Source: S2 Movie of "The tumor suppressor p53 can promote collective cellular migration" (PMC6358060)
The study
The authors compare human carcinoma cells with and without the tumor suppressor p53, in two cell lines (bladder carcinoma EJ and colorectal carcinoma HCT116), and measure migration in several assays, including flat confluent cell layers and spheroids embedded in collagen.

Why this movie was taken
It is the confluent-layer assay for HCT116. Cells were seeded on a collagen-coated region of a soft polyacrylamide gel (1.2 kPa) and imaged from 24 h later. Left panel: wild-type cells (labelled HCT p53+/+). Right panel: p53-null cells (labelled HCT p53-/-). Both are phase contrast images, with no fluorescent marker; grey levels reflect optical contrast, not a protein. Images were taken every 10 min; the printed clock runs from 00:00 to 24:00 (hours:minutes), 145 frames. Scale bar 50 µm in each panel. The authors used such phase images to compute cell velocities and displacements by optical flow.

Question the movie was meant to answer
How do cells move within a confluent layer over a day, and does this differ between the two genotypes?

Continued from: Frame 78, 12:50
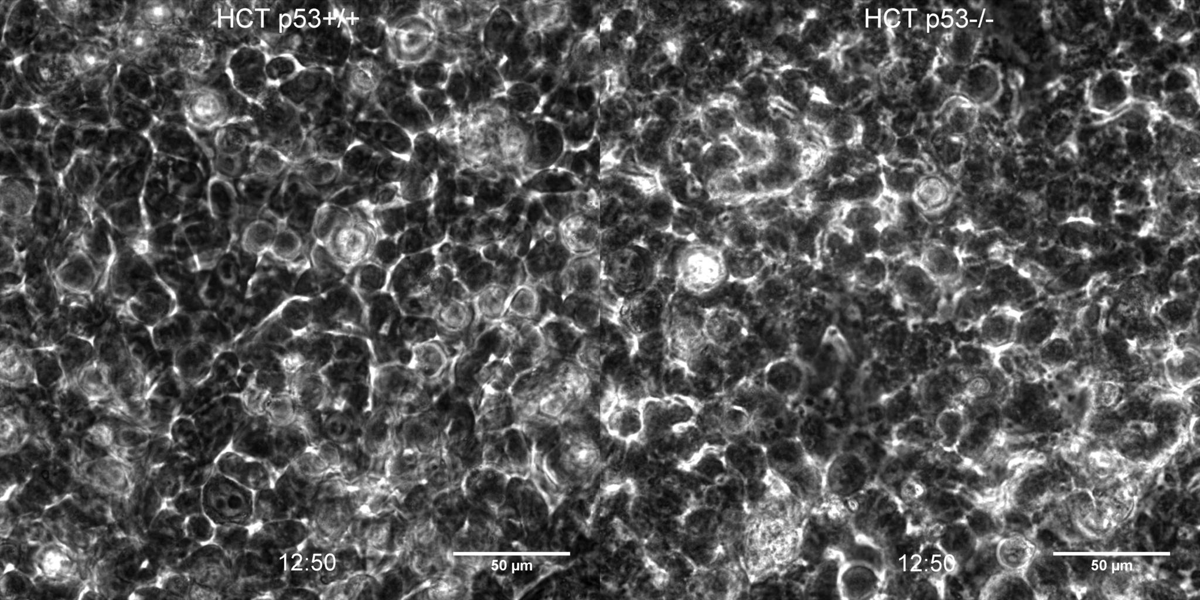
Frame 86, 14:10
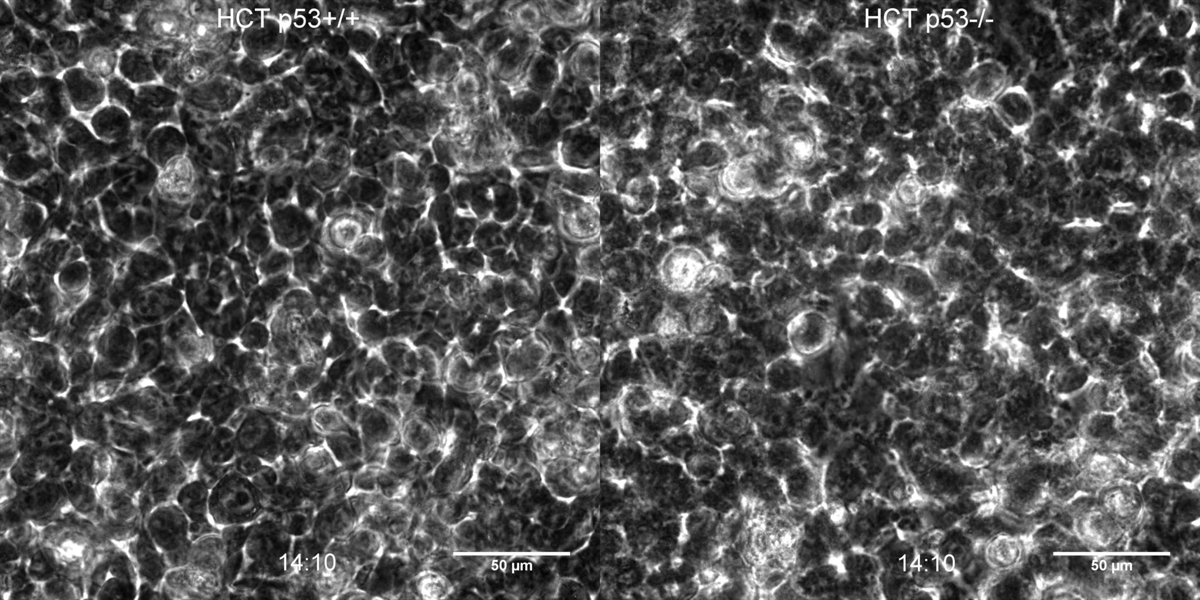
Cells in both sheets keep rising and flattening without opening gaps, and this height change seems to outlast net travel. In the wild-type layer, the adjoining bodies beside the bright round cell lose their outlines by 13:20, as expected if they are daughters respreading, while that bright cell hardly moves. A flat speckled cell brightens into a compact, ringed body by 13:20 and stays granular through 14:10. Blebbing, early death or squeezing upward would fit; division has no support. A long taut contact breaks up after 13:00 into curved borders around several rounded cells, mostly gone by 14:10, probably because tension is shared among new junctions.

The brightest p53-null cell swings about 14 µm away by 13:20 and returns by 13:40, strengthening the tether reading. Nearby, another p53-null cell acquires a round outline by 13:20 and brightens gradually into a ring by 14:10. Slow extrusion or mitotic rounding could explain it. A curved boundary holds until 13:30, then fragments around separate round cells. Motion remains local in both genotypes.

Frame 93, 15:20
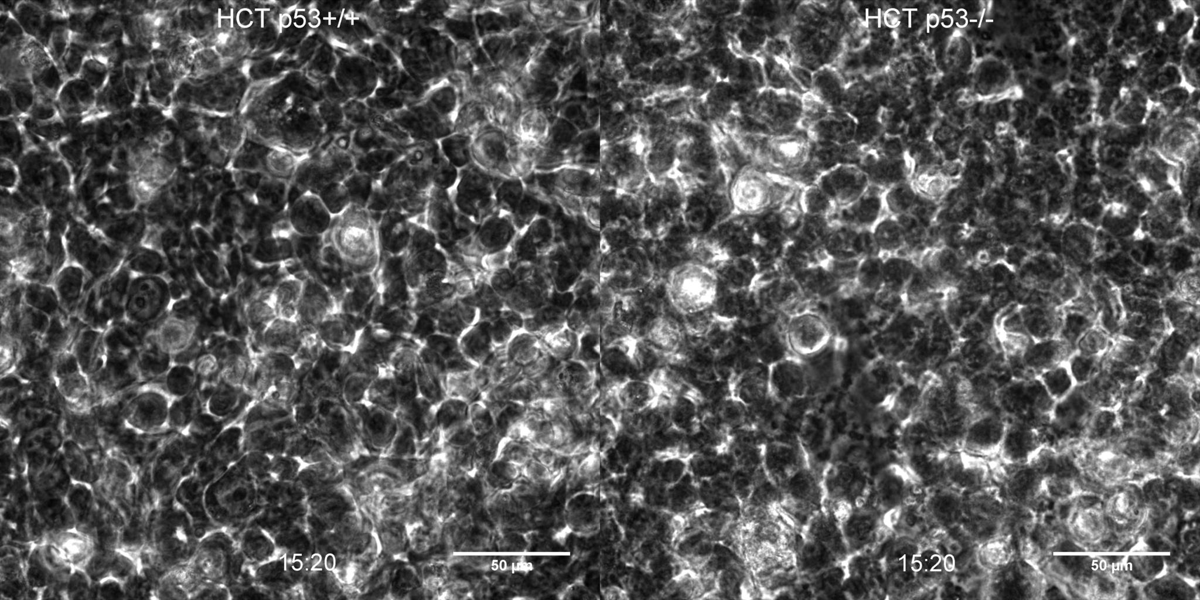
Cell loss now probably joins rounding and respreading in the wild-type sheet. One round cell about 17 µm across stays in place but shrinks and brightens after 14:20, is only about 10 µm wide by 15:00, and is gone at 15:10. That fits apoptosis or extrusion better than division, because no daughters appear, and its neighbours leave no gap. Elsewhere, a ringed cell dims and flattens by 15:10, while the granular cluster seen earlier resolves into smooth round cells, so breakdown is now less likely than overlapping cells changing height. The compact body I called possibly dying drifts about 10 µm and becomes diffuse, which leaves respreading open. A cell with two nucleolus-like spots barely moves, as expected for interphase.

In the p53-null layer, the ringed cell persists without dividing, favouring extrusion or delayed mitosis over a normal one. The brightest cell shifts only about 7 µm, and another nearby sharpens into a ring by 15:20. Neither sheet shows shared flow.

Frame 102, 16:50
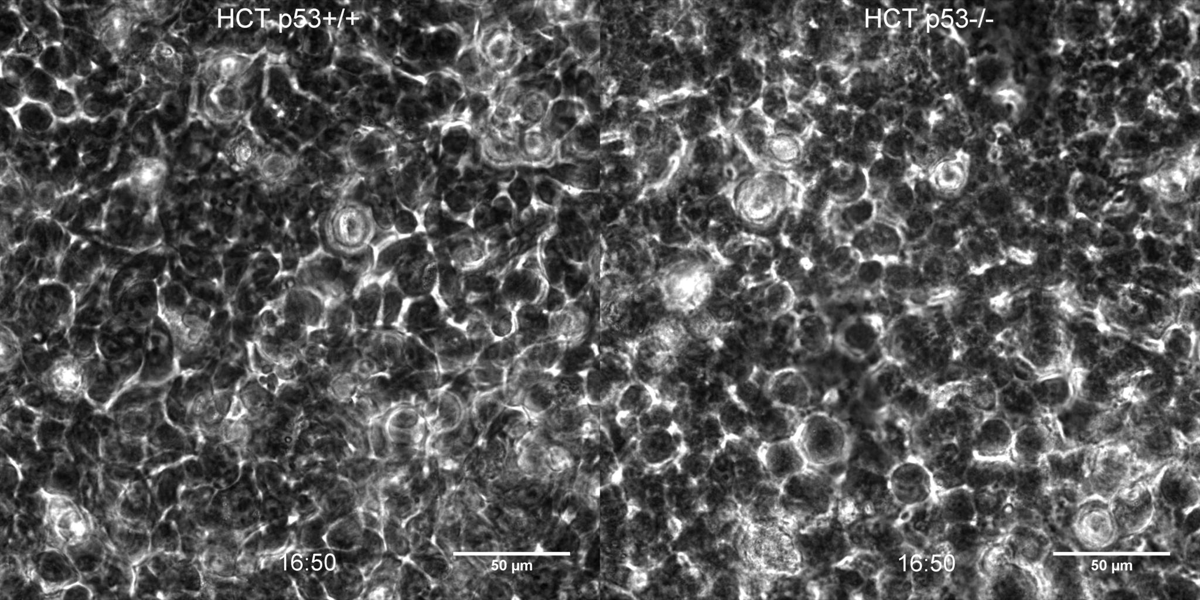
Cells in both sheets keep exchanging height for contact, and a few now travel steadily while neighbours stay put. In the wild-type layer, a ringed cell leaves a bright cluster and moves about 15 µm over roughly an hour, while the cells behind it stay grouped inside a shared curved border. The long-lived bright cell shifts only about 5 µm. A smaller round body lies against it until 16:00, then loses its outline as the bright cell becomes a cleaner ringed sphere; a neighbour slipping free is more likely than division, because no size-matched daughters remain. A small bright body appears by 16:00 and persists, perhaps dying or extruded.

In the p53-null layer, the ringed cell I thought might be extruding loses its outline by 15:50, and two adjoining smaller outlines occupy its place by 16:00. Division after nearly two hours of rounding is now likelier than extrusion, though neighbours closing over it could look alike. A polygonal contact holds, thickens by 16:20, then breaks up, probably yielding under tension. Several smooth cells about 20 µm across stand out by 16:40, from rounding or crowding. The brightest cell blurs but hardly travels. Neither sheet shows shared flow.

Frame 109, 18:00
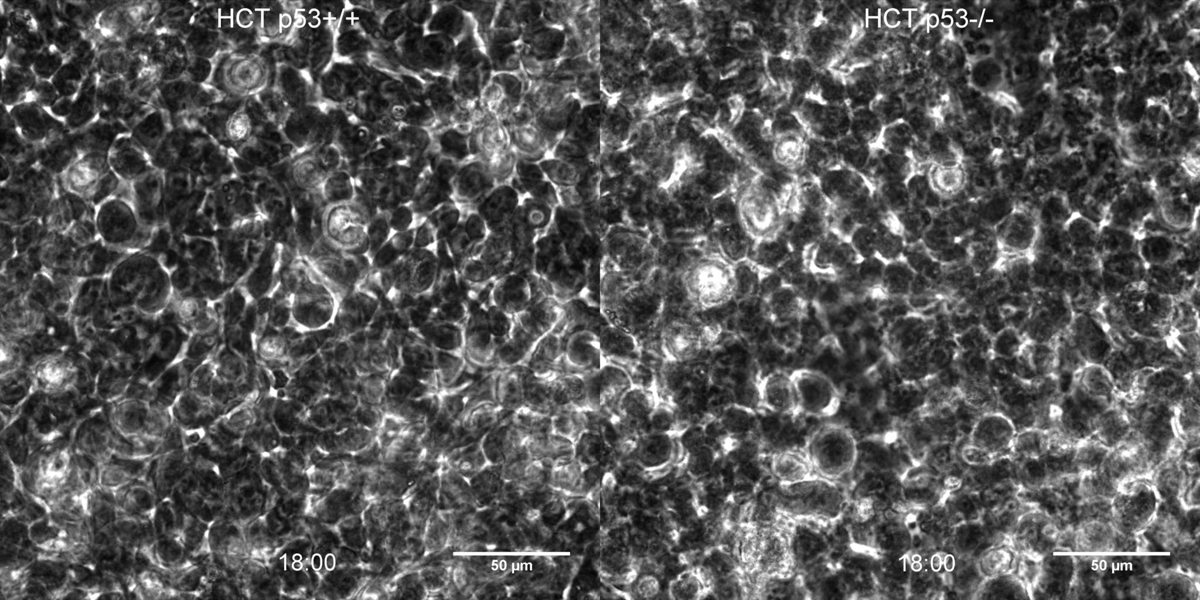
Round cells riding on the wild-type sheet now show the reversals I had described in the p53-null layer, so loose tethering or pushing from below is not tied to genotype. One bright wild-type cell moves about 15 µm one way by 17:20, is back near its start at 17:40, then travels about 27 µm the other way by 18:00, while another bright cell to its side barely shifts.

Beneath, a long curved wild-type contact breaks up and tension seems to pass to new borders. An angular cell there becomes a smooth sphere about 17 µm wide between 17:20 and 17:50, fast enough for mitotic rounding. Its larger neighbour, about 26 µm, also rounds, but no division is visible, so crowding could explain both.

In the p53-null layer, a smooth cell of about 20 µm stays round for the whole interval without dividing. A ringed cell that was round for about half an hour gives way by 17:30 to two smaller adjoining bodies, still side by side at 17:40. That pace fits an ordinary mitosis, so this is probably a division, although DNA is unlabelled. Another round cell gains a partner by 17:40, through division or a neighbour moving in. Neither sheet shows shared flow.

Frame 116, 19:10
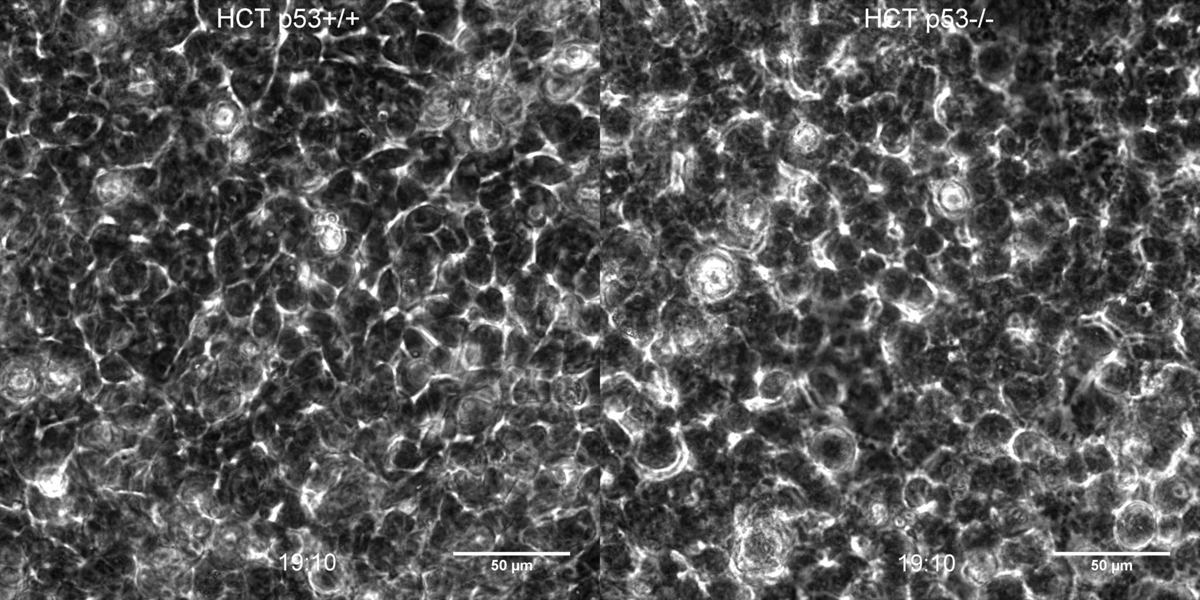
Cell death now has its clearest sign so far in the wild-type layer, and it strikes a cell that had ridden on the sheet for about 11 hours. The ringed sphere that first rose at about 07:20, and has stayed within roughly 15 µm since, keeps a smooth outline about 20 µm across until 18:20. By 18:40 it has contracted to roughly 13 µm, become much brighter and put out a cluster of small vesicles that persists through 19:10. Shrinkage with sustained blebbing fits apoptosis, in which actomyosin contraction detaches membrane from cortex; mitotic blebbing usually resolves sooner. Its long perch fits a cell extruded or arrested before it died. p53 can promote such death, but one cell cannot show that it did. The neighbours stay closed beneath it.

The two wild-type spheres seen at 18:00 lose their outlines by 18:20. The smaller could have finished mitosis, but no daughters can be followed. Another ringed cell travels about 20 µm, while its small companion moves about half as far.

The smooth 20 µm p53-null cell remains in place, undivided after more than two hours, which favours crowding or arrest over normal mitosis. The brightest cell barely moves, while nearby contacts bend and thicken.

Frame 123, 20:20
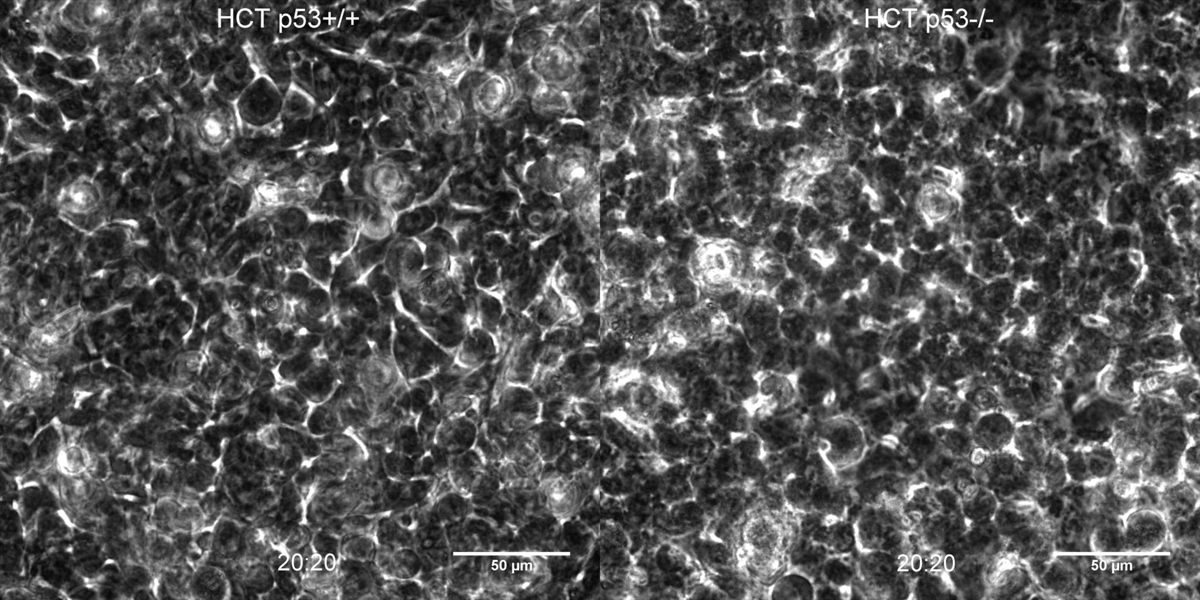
The dying wild-type cell now seems to come loose from its surroundings. Its vesicles persist until 19:30, then lose definition by 19:40. An irregular bright body, probably the same cell or its remnant, ends about 30 µm away by 20:20. Weak attachment and pushing by cells below would explain this. Recovery is not excluded, but no respreading is visible and the layer stays closed.

The rest of the wild-type sheet keeps rounding and re-linking. A ringed cell emerges by 20:00 with a round body pressed against it, through division or a neighbour rising. A long curved border about 30 µm long forms nearby and holds to 20:20, consistent with tension across several cells. One bright cell drifts about 13 µm while another shifts only about 5 µm.

The smooth p53-null cell remains undivided after more than three and a half hours, further weakening normal mitosis. The brightest cell blurs with little travel, while a thick curved contact breaks up by 20:00. Motion remains local.

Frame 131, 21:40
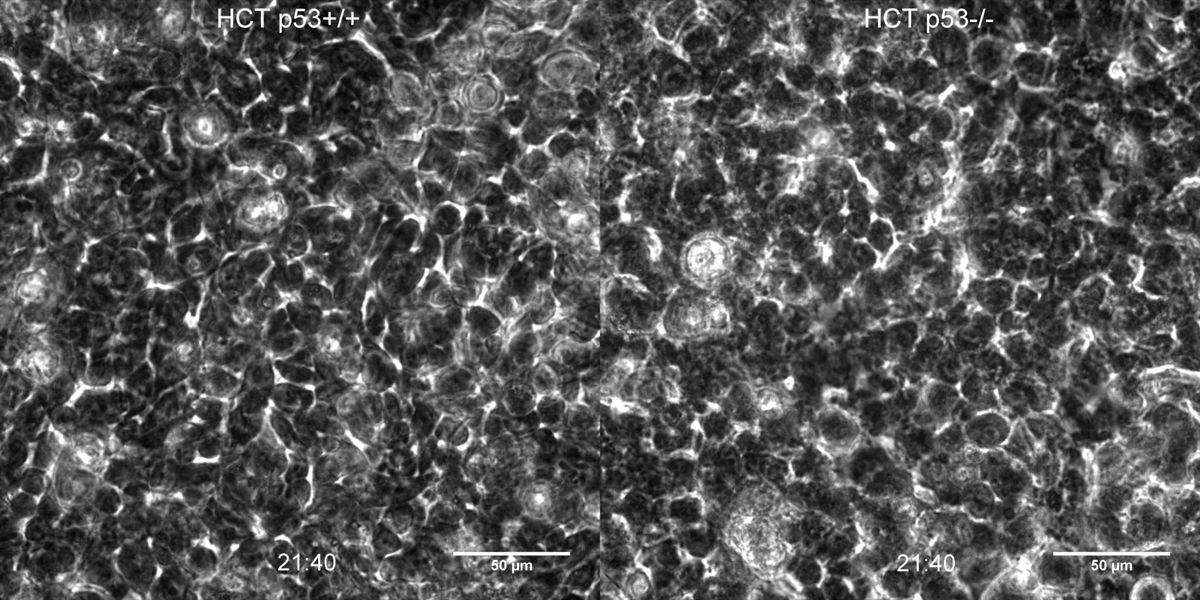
Round wild-type cells are sinking back into the sheet, and the contacts around them are reset as they do. The ringed cell and the body pressed against it become similar in size by 20:50, drift and shrink together by 21:10, then give way to a flat, angular outline by 21:30. Late division followed by respreading fits, but so do two separate cells flattening. The 30 µm border is broken by 20:50. Several cells nearby are elongated side by side by 21:30, probably under shared local tension rather than in a stream. The presumed dying cell becomes a compact, granular sphere with a small body beside it and shows no respreading, which supports death if its identity is right.

In the p53-null layer, the brightest cell sharpens into a ringed sphere but moves only about 5 µm. Another ringed cell fades after 21:00 where thick, linked contacts appear, so it may have flattened or detached. The smooth 20 µm cell still has not divided after nearly five hours, favouring crowding or arrest. Neither sheet shows shared flow.

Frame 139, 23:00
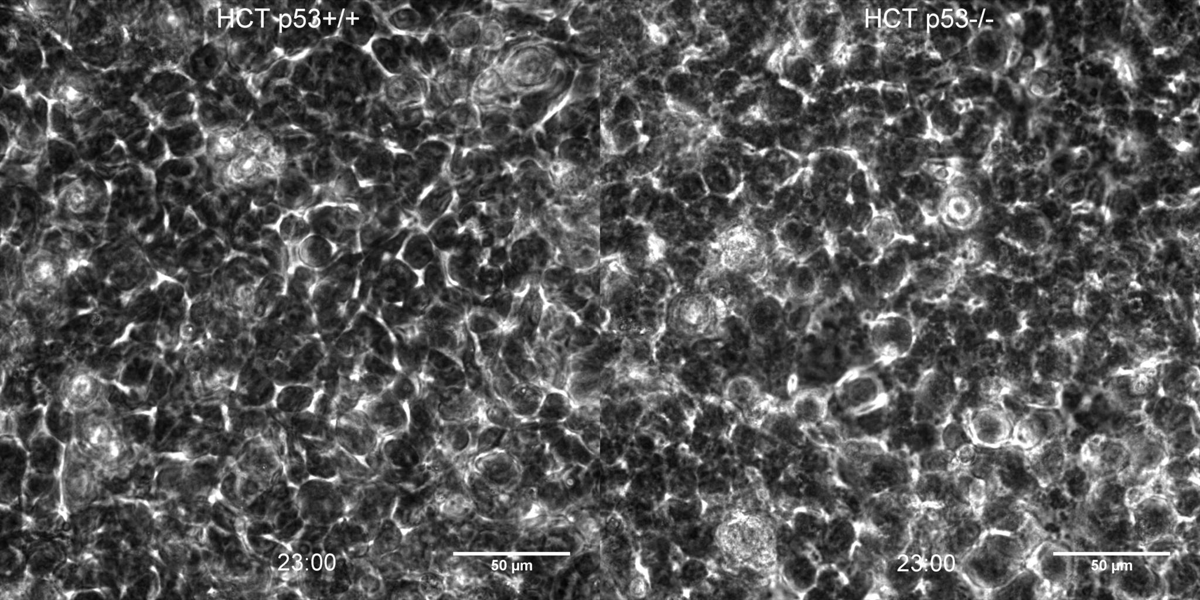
Cells raised on the wild-type sheet now come together, probably because mobile cells below push them and they stick on contact. The granular, presumed dying cell becomes lobed by 21:50 and moves about 20 µm, much of it after 22:30. A bright neighbour moves about 10 µm toward it, and by 23:00 they form one clump. Nothing respreads, so death still fits. Another bright cell drifts steadily by about 22 µm, while the one beside it covers half that distance in another direction. A large wild-type cell slides about 15 µm against a smaller one, ending oval within nested curved outlines, perhaps overlapping or partly wrapped.

In the p53-null layer, the brightest ringed cell, raised and compact until now, turns granular and irregular between 21:50 and 22:10 and ends about 15 µm away, through blebbing, early death or tilting. A ringed cell rises from thick contacts by 22:30, about 10 µm from where one faded after 21:00, so it is probably the same cell dipping and coming back up, not a new one. Elsewhere, a taut border encloses an elongated cell by 22:30 and holds. The smooth 20 µm cell can no longer be identified with confidence, so its fate stays open. Neither sheet shows shared flow.

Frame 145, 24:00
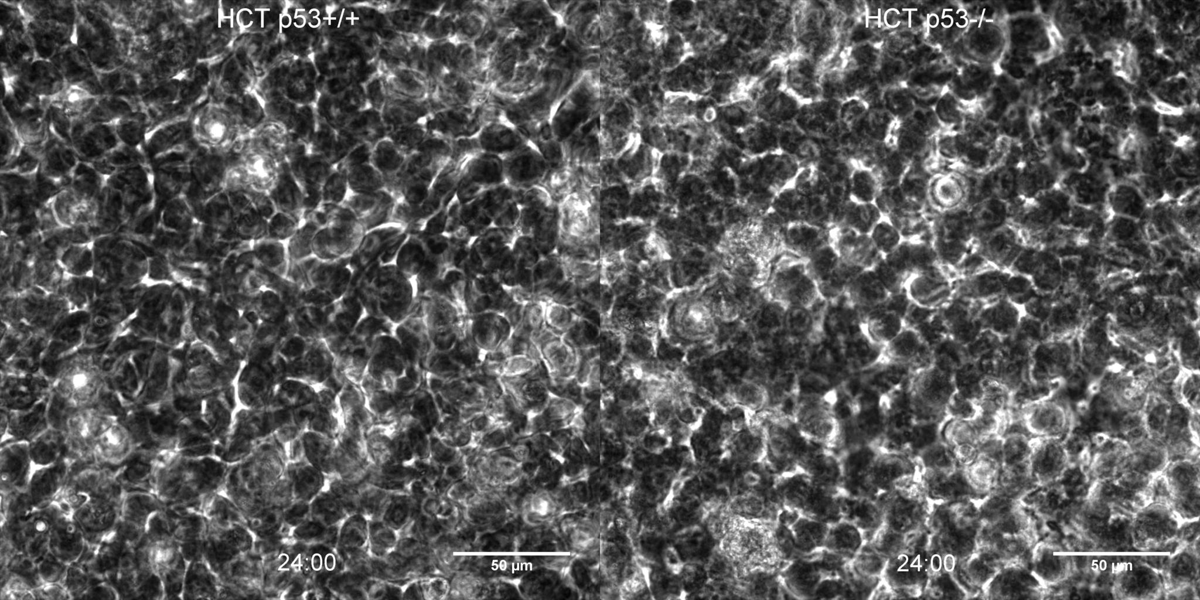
Contact between raised wild-type cells proves brief. The clump separates into at least three bright bodies by 23:20, and a clean ringed sphere lies about 25 µm from its granular neighbour by 24:00. My suggestion that they stuck together now looks weak. Below them, a 15 µm round wild-type cell becomes two large adjoining outlines by 23:30, then overlapping ones. Because the pair outsizes the original, neighbours sliding over each other are likelier than division. A curved contact forms beside them by 23:40 and holds, while a large cell with nucleolus-like spots barely moves.

Among p53-null cells, the taut border yields by 23:30 and a ringed pair dissolves into overlapping cells. One ringed cell drifts about 9 µm, but a large granular body stays put.

After a day, both sheets remain closed and active without a field-wide flow, and they still differ in pace: over this last hour local displacement averages about 5.8 µm/h among wild-type cells and 3.5 µm/h among p53-null cells. Changes of cell height may register as motion, so part of the gap could reflect wild-type cells deforming more, not only travelling further.

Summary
HCT116 cells in both genotypes behave as a closed but fluid epithelium. They jostle, exchange neighbours and change height without opening gaps, and the wild-type layer does so faster. Long, taut contacts form, hold for up to a few hours, then break up, probably as actomyosin tension passes to new junctions. At 00:00 many wild-type cells are angular or stretched, while p53-null cells look compact; by 24:00 wild-type outlines look more crowded and the contrast is weaker.

Rounding and probable divisions stir the sheets locally. A giant wild-type cell rounds by 03:30, becomes lobed at 05:10, and its lobes merge into one broad granular outline by 06:50. Likely daughter pairs follow in the wild-type layer at 10:20 and 12:50, and in the p53-null layer at 17:30, with less certain ones at 09:10 and 16:00. Cell loss is probable in both: a wild-type cell shrinks and vanishes at 15:10, a p53-null cell does much the same by 07:10, and a wild-type cell that had been raised for about 11 hours blebs like an apoptotic cell from 18:40.

Raised round cells move in bursts and sometimes reverse: p53-null at 11:40–13:40, wild-type at 17:20–18:00. That suggests loose tethering or pushing from below.

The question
The movie answers this for one field of each genotype: wild-type cells move faster. Local displacement over 10 minutes averages about 6.2 µm/h in the wild-type layer and 3.9 µm/h in the p53-null layer, a ratio near 1.6. The wild-type layer leads in every 10-minute interval, and both slow slightly over the day. Averaged over 2 h the speeds fall to about 2.8 and 1.7 µm/h, so in both layers most motion is back-and-forth. Estimated net travel in 4 h is typically about 6 and 4 µm, less than a cell diameter.

Motion is local. Neighbouring regions about 26 µm apart share direction weakly over 2 h, somewhat more in the p53-null layer (correlation about 0.3 against 0.2). Neither field translates by more than about 3 µm in any 2 h, an amount stage drift could explain.

Raised cells misreport the sheet. One wild-type ringed sphere stays within about 15 µm from 07:20 to 18:30 although its layer is the faster; a p53-null granular body stays within 20 µm all day, while the brightest p53-null cell ends about 50 µm from its start. The difference in speed fits a role for p53 in motility, but density, height changes and field choice could contribute, and replicate fields must decide.

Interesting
A giant wild-type cell, about 32 µm across, stays round for about 90 minutes, becomes several lobes, then a single broad body (03:30–06:50). This could be a polyploid cell whose cytokinesis regressed after a multipolar or delayed mitosis. In other work about 29% of tetraploid HCT116 cells divided multipolarly, and p53 loss raised that fraction in matched lines (PMC3208627). Confidence is good for mitotic rounding, moderate for regression and low for multipolarity; live DNA, spindle and membrane labels would test it.

The apoptotic-looking wild-type cell sat nearly still above the sheet for about 11 hours before it blebbed, so extrusion or mitotic arrest may precede death by half a day. I am fairly confident of its identity, less of the cause. Confocal imaging with DNA, membrane and caspase reporters could separate extrusion, engulfment and arrest.

Wild-type motion is faster yet shares direction over a slightly shorter range. p53-null cells may hold their neighbours more firmly, or be packed more tightly. Junction labels, traction measurement and matched densities, with p53 restored in null cells, would distinguish these.

